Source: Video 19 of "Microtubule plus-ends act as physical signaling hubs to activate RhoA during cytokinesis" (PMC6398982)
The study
The authors film dividing Drosophila S2 cells, flattened on concanavalin A-coated glass, by live TIRF microscopy, which shows only the region close to the bottom surface of the cell. They ask how microtubules and cytokinesis regulators influence where the cell cortex contracts.

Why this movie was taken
It is a drug wash-in experiment. The cell expresses Dm ECT2-EGFP (Pebble, the activator of the small GTPase RhoA; green) and Tag-RFP-T-α-tubulin (microtubules; red). The Polo kinase inhibitor BI 2536 (1 µM in the methods) is washed in between 04:34 and 05:49. Layout: top left, microtubules (grey); top right, ECT2-EGFP (grey); bottom left, merge; bottom right, clock (min:s) and drug label. Frames were taken every 5 s after anaphase onset; the methods give 20–30 s intervals before it. The printed clock runs from 00:00 to 11:44; whether 00:00 is anaphase onset is not stated. Scale bar 5 µm.

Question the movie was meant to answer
Does inhibiting Polo kinase during division affect the distribution of ECT2 near the cell surface, and if so, where and how soon?

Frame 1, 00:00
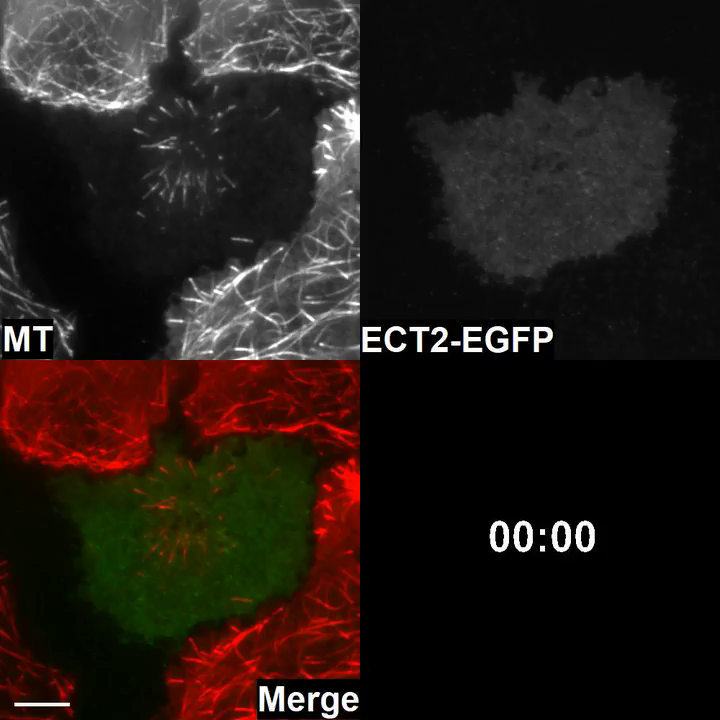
The cell at the centre is in mitosis, and its ECT2 is not yet polarised. ECT2 (Pebble) loads RhoA with GTP; active RhoA then drives formin-dependent actin assembly and, through Rho kinase, myosin II activation, so where ECT2 concentrates helps decide where the cortex contracts. In other work, anaphase microtubules deliver centralspindlin to the equatorial cortex, and in human cells Polo-like kinase 1 phosphorylates its RacGAP subunit so that ECT2 can bind (PMC2680334). Falling Cdk1 activity also lets ECT2 engage the membrane (PMC5177604). Adding BI 2536 mid-division will ask whether ECT2 near the membrane needs continuing Polo activity.

For now no drug is present. The cell has only short, sparse microtubule segments near its bottom surface, arranged around one dark centre, so they are probably the outer parts of a single aster whose pole lies just above the imaged layer; its neighbours keep the dense, long networks of interphase. ECT2-EGFP spreads almost evenly across the cell's footprint, with fine speckles but no equatorial band or clear enrichment at microtubule tips. Part of this signal may be cytosolic protein within the TIRF layer. The pattern fits metaphase or very early anaphase, but the chromosomes are unlabelled and the spindle core lies above the imaged layer, so the exact stage is uncertain. The neighbours show no detectable ECT2-EGFP, probably because they do not express it.

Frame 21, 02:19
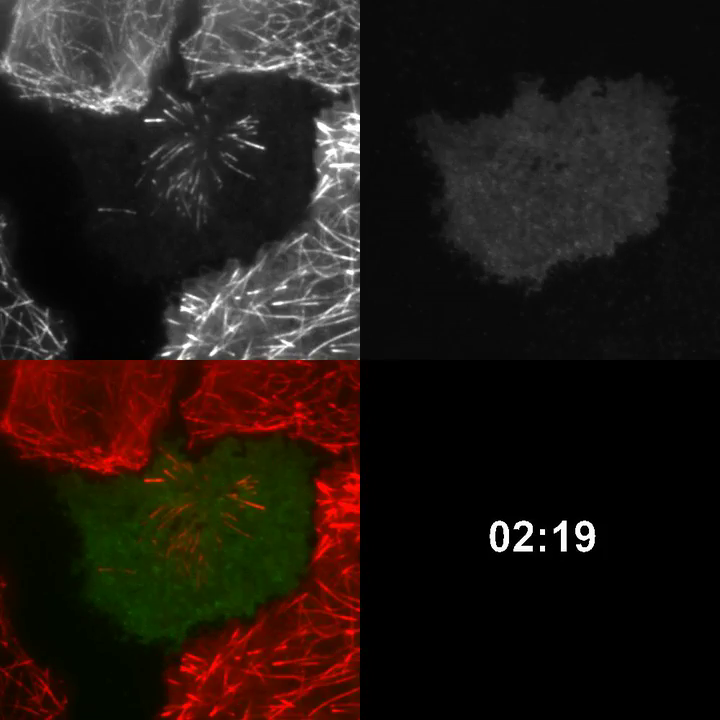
The cell still appears to be waiting at or close to the metaphase-anaphase transition: its astral microtubules keep turning over, but ECT2 has not been concentrated anywhere. Individual microtubule segments appear and vanish near the bottom surface for most of the interval, as expected from dynamic instability. By 02:19 the segments are longer and more numerous, still radiating around the same dark centre. This could be the start of astral growth, which in other cells follows the fall in Cdk1 activity at anaphase, but one moment cannot separate that from normal fluctuation or a small spindle tilt toward the glass.

ECT2-EGFP remains even and speckled, without tip enrichment or an equatorial band, and the cell margin does not pull in. The clock advances in steps of about 20 s, matching the pre-anaphase sampling rate. Polo is uninhibited here, so its activity alone is evidently not enough to polarise ECT2; anaphase signals are probably still missing.

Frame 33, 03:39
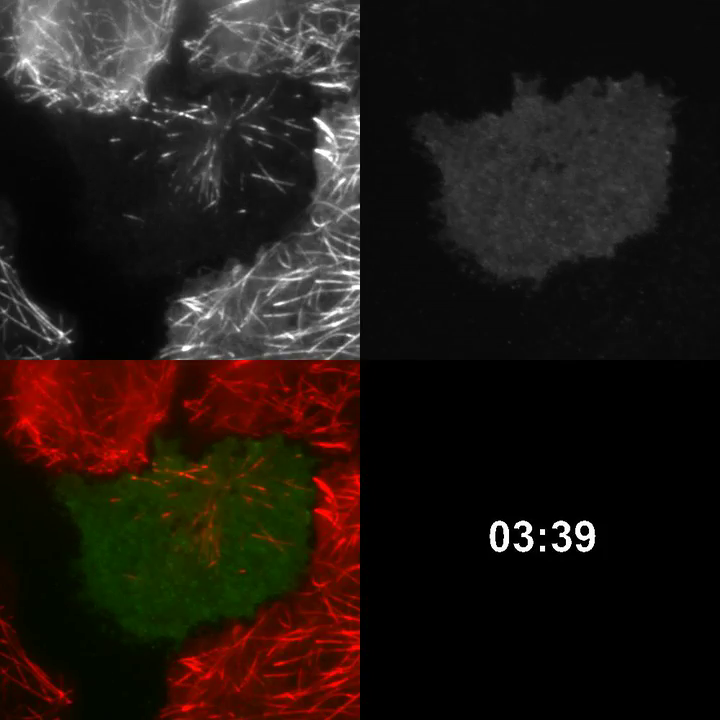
The cell is extending its astral microtubules outward along the bottom cortex, but ECT2 has not yet responded. The wider array seen at 02:19 was not a passing fluctuation: it persists, and by 03:39 segments reach close to the lateral margins, several of them separated from the centre. These are probably the distal parts of long microtubules that enter the TIRF layer only where they meet the cortex. The radial focus also drifts toward the upper neighbours, as if a pole or the whole spindle were shifting or tilting, so part of the wider reach could reflect closer contact with the glass. Lower Cdk1 activity at anaphase approach would favour longer asters, but that is a guess.

ECT2-EGFP stays even and speckled, with no band or tip enrichment, and the margin holds. Microtubules contacting the cortex are thus not sufficient to concentrate ECT2 here. Sampling remains about 20 s, suggesting the experimenters had not yet recorded anaphase onset.

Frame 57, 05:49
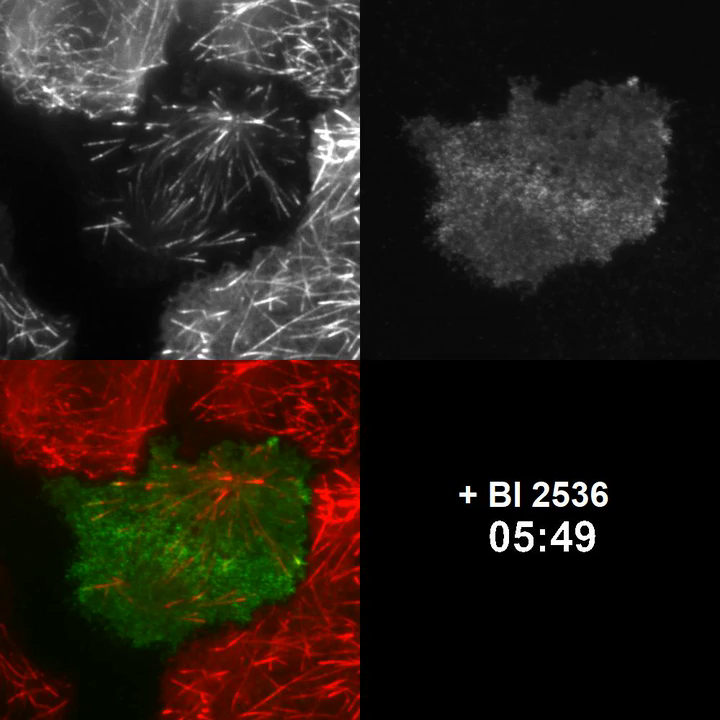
The cell has entered anaphase and polarised its ECT2, and it did so in two places before the drug. From about 04:09 ECT2-EGFP gathers beyond the ends of the upper aster's microtubules, forming a bright, speckled central patch by 04:24-04:29. Over the same seconds small ECT2 caps form on microtubule tips that touch the right margin; one reaches about three times the level of the nearby cortex by 04:34. Falling Cdk1 activity probably lets ECT2 engage the membrane, while centralspindlin carried on microtubules directs it. Sampling tightens to 5 s, which supports anaphase onset.

From about 04:19 a second array appears on the far side of the patch, so ECT2 is gathering between two asters, as expected for the equator.

The wash-in gap follows. At 05:49, with BI 2536 newly present, ECT2 lies in a broad diagonal band between the asters and reaches both side margins, with bright spots where microtubule tips meet the right margin and upper left flank. Equatorial and tip ECT2 have therefore not been lost, and both grew across the gap. The signal becomes abruptly grainier, so an imaging change may add to the difference. The margin shows no clear furrow yet.

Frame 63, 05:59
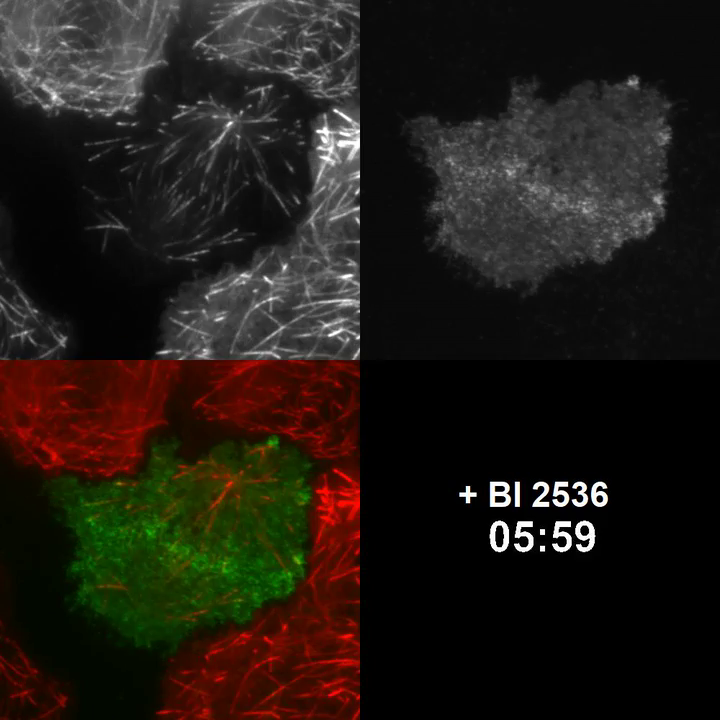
The cell holds ECT2 at its equator and begins to tighten it in the first 10 s recorded with BI 2536 present. The diagonal band persists across the footprint, and its middle narrows from about 4 µm at 05:49 to just under 3 µm at 05:59, while its left part stays as broad as before. Speckles rearrange from frame to frame, so three time points show only the start of a possible focusing. The ECT2 spots at the right margin, where the upper aster's microtubules end, are still present.

Persistence does not yet show that ECT2 is independent of Polo. The drug must enter the cell, phosphatases must remove existing Polo-dependent phosphates, and bound ECT2 must then come off; any of these could cause a lag. The exact wash-in moment is also hidden in the gap.

Both asters remain, with individual microtubules near the upper pole turning over. Tubulin dims by 05:59 in the neighbours too, so a small focus change is likelier than drug-induced disassembly. The margin still shows no furrow.

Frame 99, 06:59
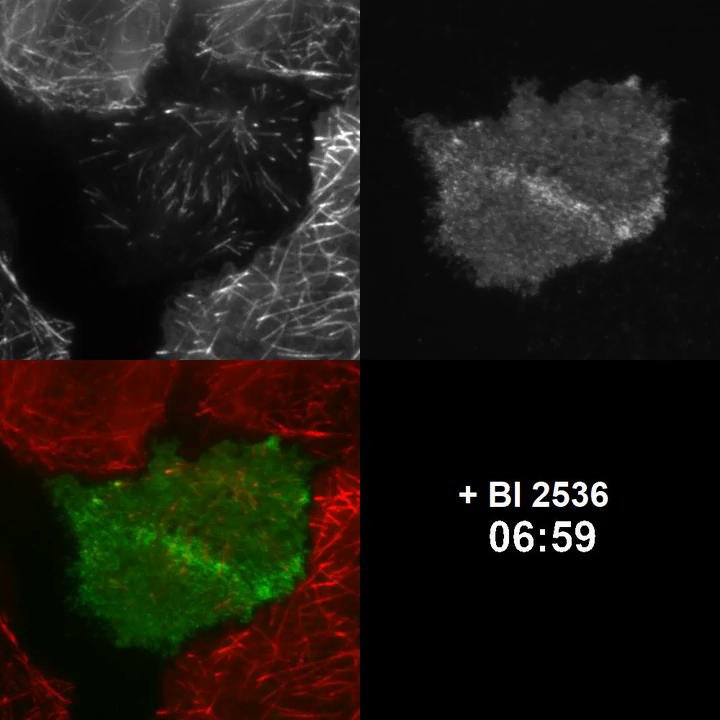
The cell is concentrating ECT2 into a narrow equatorial band despite 70 to 145 s in BI 2536. The band's middle is already near 2 µm wide at times from 06:04, though it flickers; its two ends tighten later, from about 06:24, and by 06:59 ECT2 forms a bright diagonal ridge with a strong patch where it meets the right margin and lower levels over both asters.

So equatorial ECT2 is not quickly lost, and at this dose and time its focusing continues. Either Polo is less needed once ECT2 has been recruited, or its phosphates are still decaying; without a Polo readout I cannot tell. Cortical RhoA feedback or flow could also sharpen the band.

ECT2 also stays on microtubule tips at the cortex: spots on the upper left flank sit at outer microtubule ends, and the right margin keeps bright caps beside the upper aster. Channel bleed-through cannot explain them, because the neighbours' dense microtubules give no ECT2-EGFP signal. The upper aster now appears as shorter segments, but tubulin also dims in the neighbours, so focus or bleaching may contribute. No furrow shows at the margin, so ECT2 has focused without visible ingression.

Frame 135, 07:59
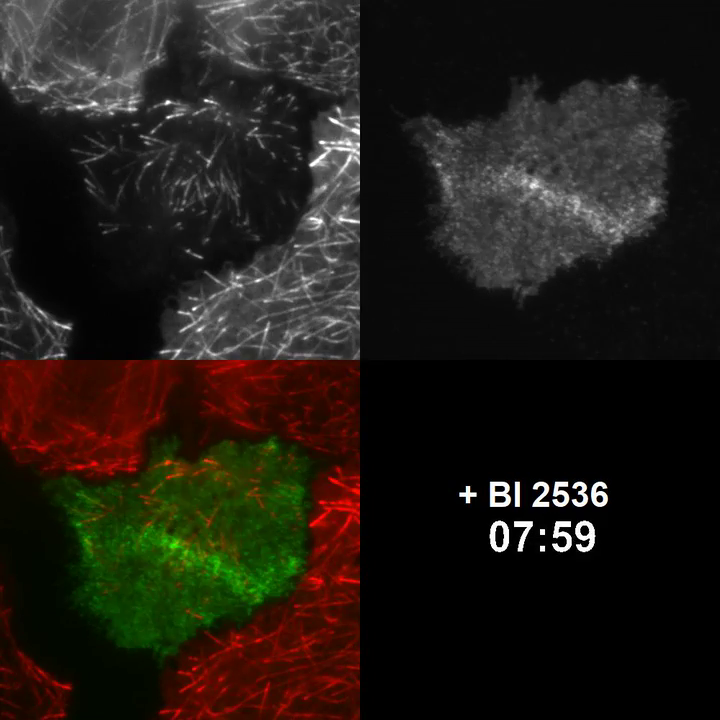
The cell keeps ECT2 focused at its equator after 130 to 205 s in BI 2536, but ECT2 at the cell margin has begun to fall. The diagonal ridge between the asters stays about 2 µm wide and its middle brightens. In contrast, the caps on the right margin beside the upper aster lose most of their excess, dropping from about 2.7 times the polar cortex at 06:49 to 1.6 times by 07:49, and the patch where the band meets the right margin also dims slightly.

The spots at microtubule ends in the upper left corner fade as well, although microtubules still reach there. Tip-associated ECT2 may therefore be more Polo-sensitive than the equatorial pool, for example if its phosphates are removed and it must be reloaded continually. Normal clearing of ECT2 from non-equatorial tips is the main alternative. ECT2 still lines the left margin, in streaks along microtubules.

The upper aster keeps turning over and now looks less radial, with crossing segments that mostly stop at the band. The lower aster is sparse, perhaps because its microtubules have left the imaged layer. The left margin shows at most a slight concavity and no convincing furrow.

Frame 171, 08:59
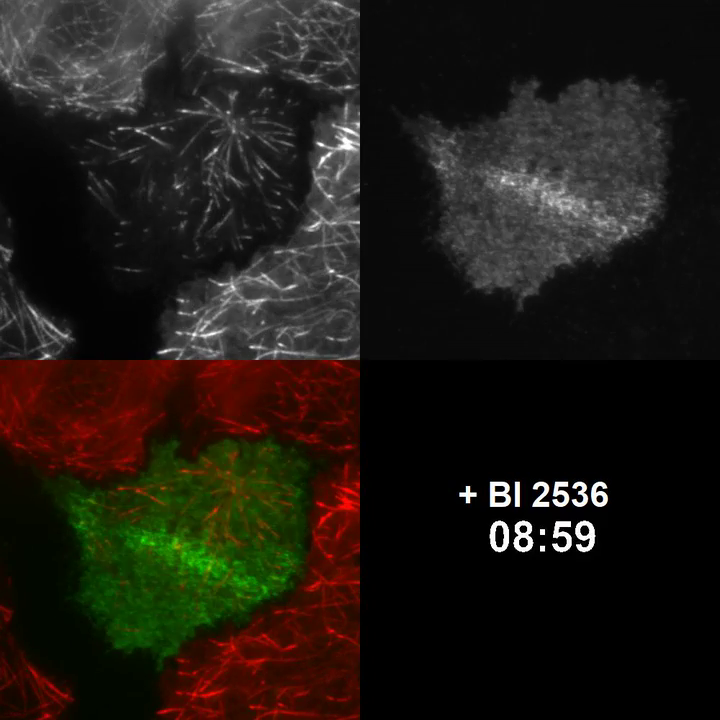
The cell still holds ECT2 at its equator after 190 to 265 s in BI 2536, while ECT2 continues to leave the margin. The right flank of the band, which stood about 1.5 times above the polar cortex until 07:09, is down to about 1.2 times, and the former caps beside the upper aster have nearly gone. The left margin declines more slowly and keeps some ECT2 near microtubule ends. The central band itself is as bright as before but broadens from about 2 to nearly 3 µm and looks more granular. Central ECT2 thus does not share the loss, perhaps because it is held by the central spindle, by RhoA feedback, or by Polo-dependent phosphates that last longer there.

From about 08:19 the upper aster's microtubules converge on a focus well away from the band, and by 08:59 they form a clear radial array. The pole has probably moved closer to the glass, perhaps also poleward as the spindle elongates; tubulin in the neighbours does not rise to match. Polo inhibition has thus not abolished this aster, and many of its microtubules extend to the band and right flank, so the right margin is losing ECT2 while microtubules still arrive. The left margin is slightly concave, but no convincing furrow is ingressing.

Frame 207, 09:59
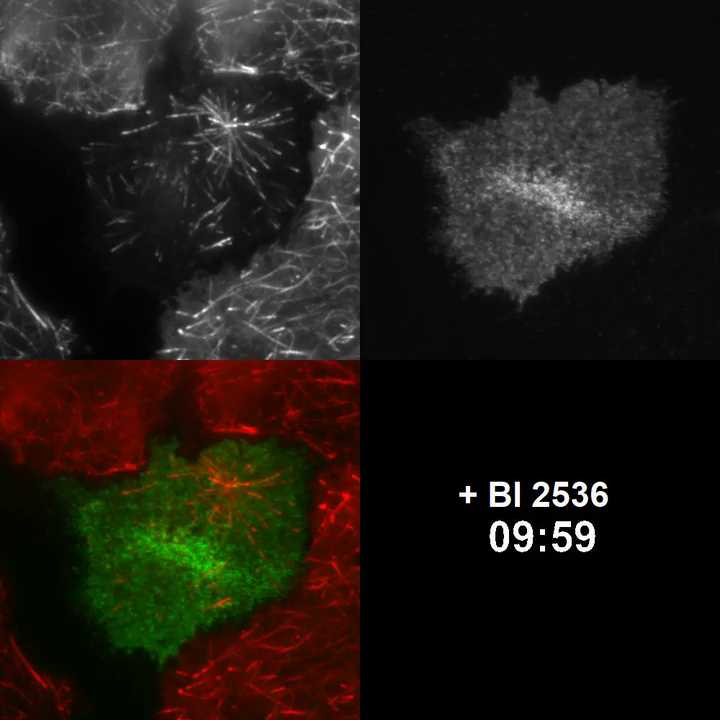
The cell has now lost most of its margin ECT2 after 250 to 325 s in BI 2536, while keeping the central pool. ECT2 on the right flank sinks to about the level of the polar cortex by 09:49, close to its pre-anaphase value, and the left flank weakens too, leaving the signal mostly in a granular central patch. The middle flickers, blurring near 09:29 and sharpening by 09:49, but does not decline. ECT2 averaged over the whole footprint hardly changes, so bleaching does not explain a loss restricted to the margin. Slow release as Polo's phosphates decay fits; in the study's untreated ECT2 cell, patches at the equatorial margin are still strong at a similar time after ECT2 first gathers, though that is one cell only.

The upper aster tightens into a bright focus by 09:59, so its pole probably lies closer to the glass. Its microtubules remain dynamic, and one long microtubule reaches past the band's right end around 09:29. Below the band, segments now fan around a diffuse tubulin haze, probably the second aster or spindle material just above the imaged layer. Microtubule loss therefore does not easily explain the weaker flanks. The side margins still show no furrow.

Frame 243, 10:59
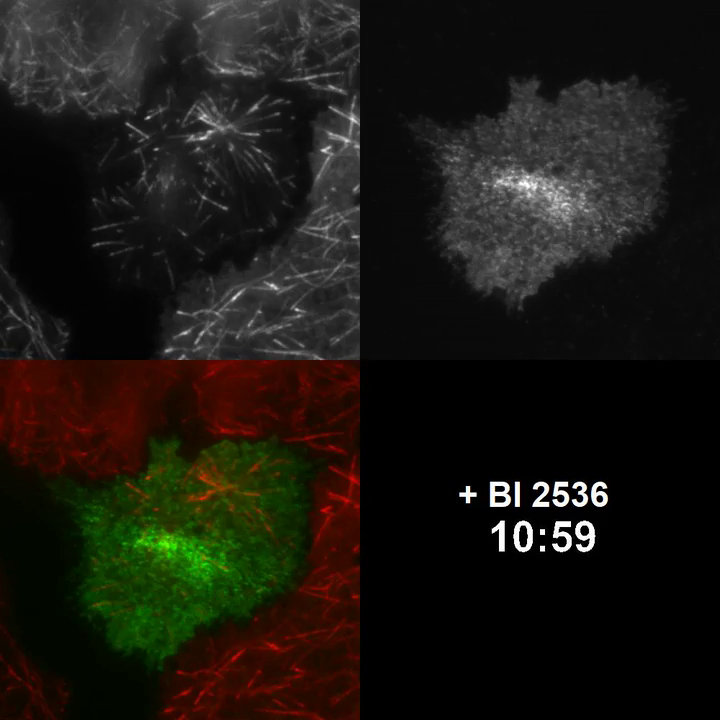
The cell strengthens ECT2 in the middle of its equator after 310 to 385 s in BI 2536, while the margins stay depleted. The band flickers as a granular streak until about 10:29, then brightens through its middle and left half from 10:39, giving a compact, bright patch at 10:59. The right flank remains at or slightly below the polar cortex despite microtubules still reaching it. Some speckles line the upper left flank, but they stay well below the level of 07:09, so this is not a recovery.

Polo inhibition is therefore not steadily stripping ECT2 from everywhere: the central pool grows as the margin pool stays away. Central-spindle binding, local RhoA feedback, cortical flow or continued microtubule delivery could feed the patch; slow decay of Polo's phosphates at this site also remains possible.

The upper aster stays radial and dynamic, its focus dimmer at 10:59 as tubulin dims in the neighbours too. The diffuse tubulin haze overlaps the band's bright part, so out-of-focus central spindle now seems at least as likely as the second aster. The side margins still do not ingress, so concentrated ECT2 has not produced a visible furrow here.

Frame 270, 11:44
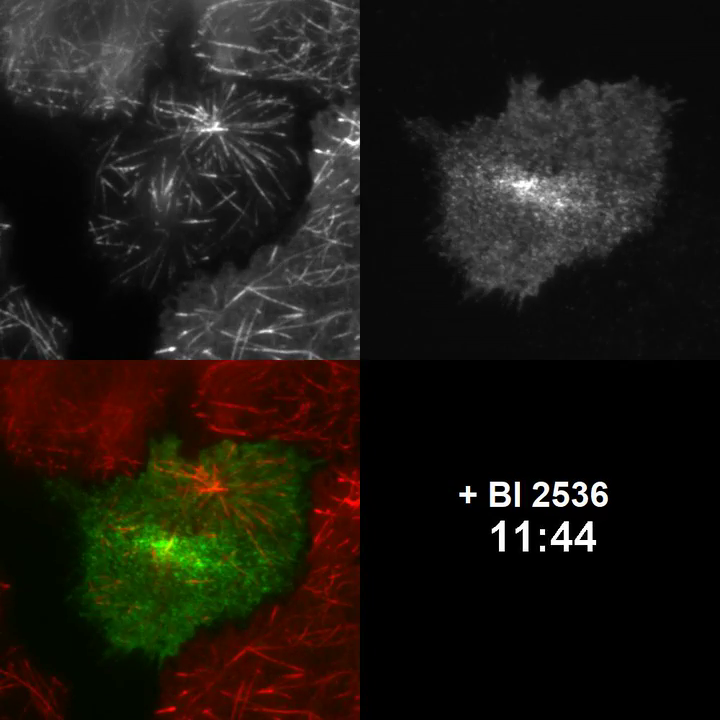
The cell ends the recording with two different outcomes for its ECT2, 355 to 430 s after BI 2536 arrived. The compact central patch persists at about four times the polar cortex, trailing into a dimmer, granular zone toward the right. The flanks stay depleted: the right margin, once the brightest edge, is no brighter than the polar cortex, and no lasting ECT2 caps stand out at microtubule tips there. Central ECT2 therefore outlasts several minutes of inhibitor, while margin ECT2 does not, although without a Polo readout partial dependence at the centre remains possible.

From about 11:19 the upper aster sharpens into a dense radial array, and by 11:29 the tubulin haze resolves into short, fanned bundles beneath the brightest ECT2. These are probably central-spindle microtubules, or ones from the second aster, nearing the cortex, so part of the lasting ECT2 may be bound to the central spindle. The neighbours sharpen slightly too, so focus contributes. No clear furrow forms: the footprint is about 8% narrower along the equator than at 06:59, but narrows as much on either side of it. Loss of ECT2 from the margin could explain this, but strong adhesion to the glass or too little time could also.

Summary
The cell uses its asters to place ECT2, which activates RhoA and so helps choose where the cortex contracts. Until about 03:39 astral microtubules lengthened along the bottom cortex while ECT2 stayed even, so contact alone did not concentrate it. From about 04:09, as anaphase probably began, ECT2 gathered in two places before any drug: a central patch between the upper aster and a second one visible from 04:19, and caps on microtubule tips at the right margin. Falling Cdk1 activity and centralspindlin carried by microtubules probably drove this.

After BI 2536 arrived (between 04:34 and 05:49), ECT2 first formed a broad band reaching both flanks, with bright margin spots. The band narrowed to about 2 µm by 06:59. From about 07:09 the margin pool declined, falling on the right flank to the level of the polar cortex by 09:49, and it did not return. The central pool stayed, and brightened to a compact patch above short microtubule bundles by 11:44. Microtubules still reached the margins. No clear furrow formed.

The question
Yes, with a difference between sites, in one cell. ECT2 near microtubule tips and the equatorial margin was lost. The caps beside the upper aster lost about half their excess by 07:09 (80–155 s after wash-in). The right equatorial flank fell halfway by about 08:09–08:49 (140–255 s) and reached the polar level by 09:49 (240–315 s). The left flank fell more slowly and less completely; its speckles at 10:59 were not a recovery. Central ECT2 persisted for 355–430 s and grew. Bleaching does not explain this, because the whole-footprint signal stayed steady.

In the study's untreated ECT2 cell, patches at both equatorial margins strengthened for about 3 min and were still about 1.5 times the polar level 5.5 min after ECT2 first gathered, when the right flank here was already at the polar level. One patch did fade late, so some loss is normal. This supports a need for Polo activity to keep ECT2 at the margin, and less need at the centre. It remains one treated and one untreated cell, without a Polo readout, and the wash-in moment is hidden in the gap.

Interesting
1. Margin ECT2 faded while the central patch grew. The cell probably holds a labile pool on microtubule tips and cortex, and a stabler one at the midzone. The difference is clear here; its cause is moderately supported. In a companion movie, MKLP1 stays in spots along the margin under BI 2536, so the platform may remain while ECT2 leaves it. Test: image ECT2, MKLP1 and EB1 together, with BI 2536 or vehicle, and do FRAP at both sites.

2. The brightest ECT2 at 11:44 overlapped short, fanned microtubule bundles. Central-spindle binding could protect it. The overlap is clear and bleed-through is unlikely, since the neighbours' microtubules give no ECT2 signal; focus could still contribute. Test: image centralspindlin too, then depolymerise microtubules acutely and see whether ECT2 disperses.

3. ECT2 stayed concentrated centrally for minutes without a visible furrow. ECT2 on the central spindle may not activate cortical RhoA well once the margin pool is gone, or adhesion to the glass may resist ingression. A companion movie shows the active-RhoA reporter dimming after BI 2536, but bleaching may add to that. Test: film RhoA and myosin sensors in treated and untreated cells, on weaker adhesion and through the full cell height.

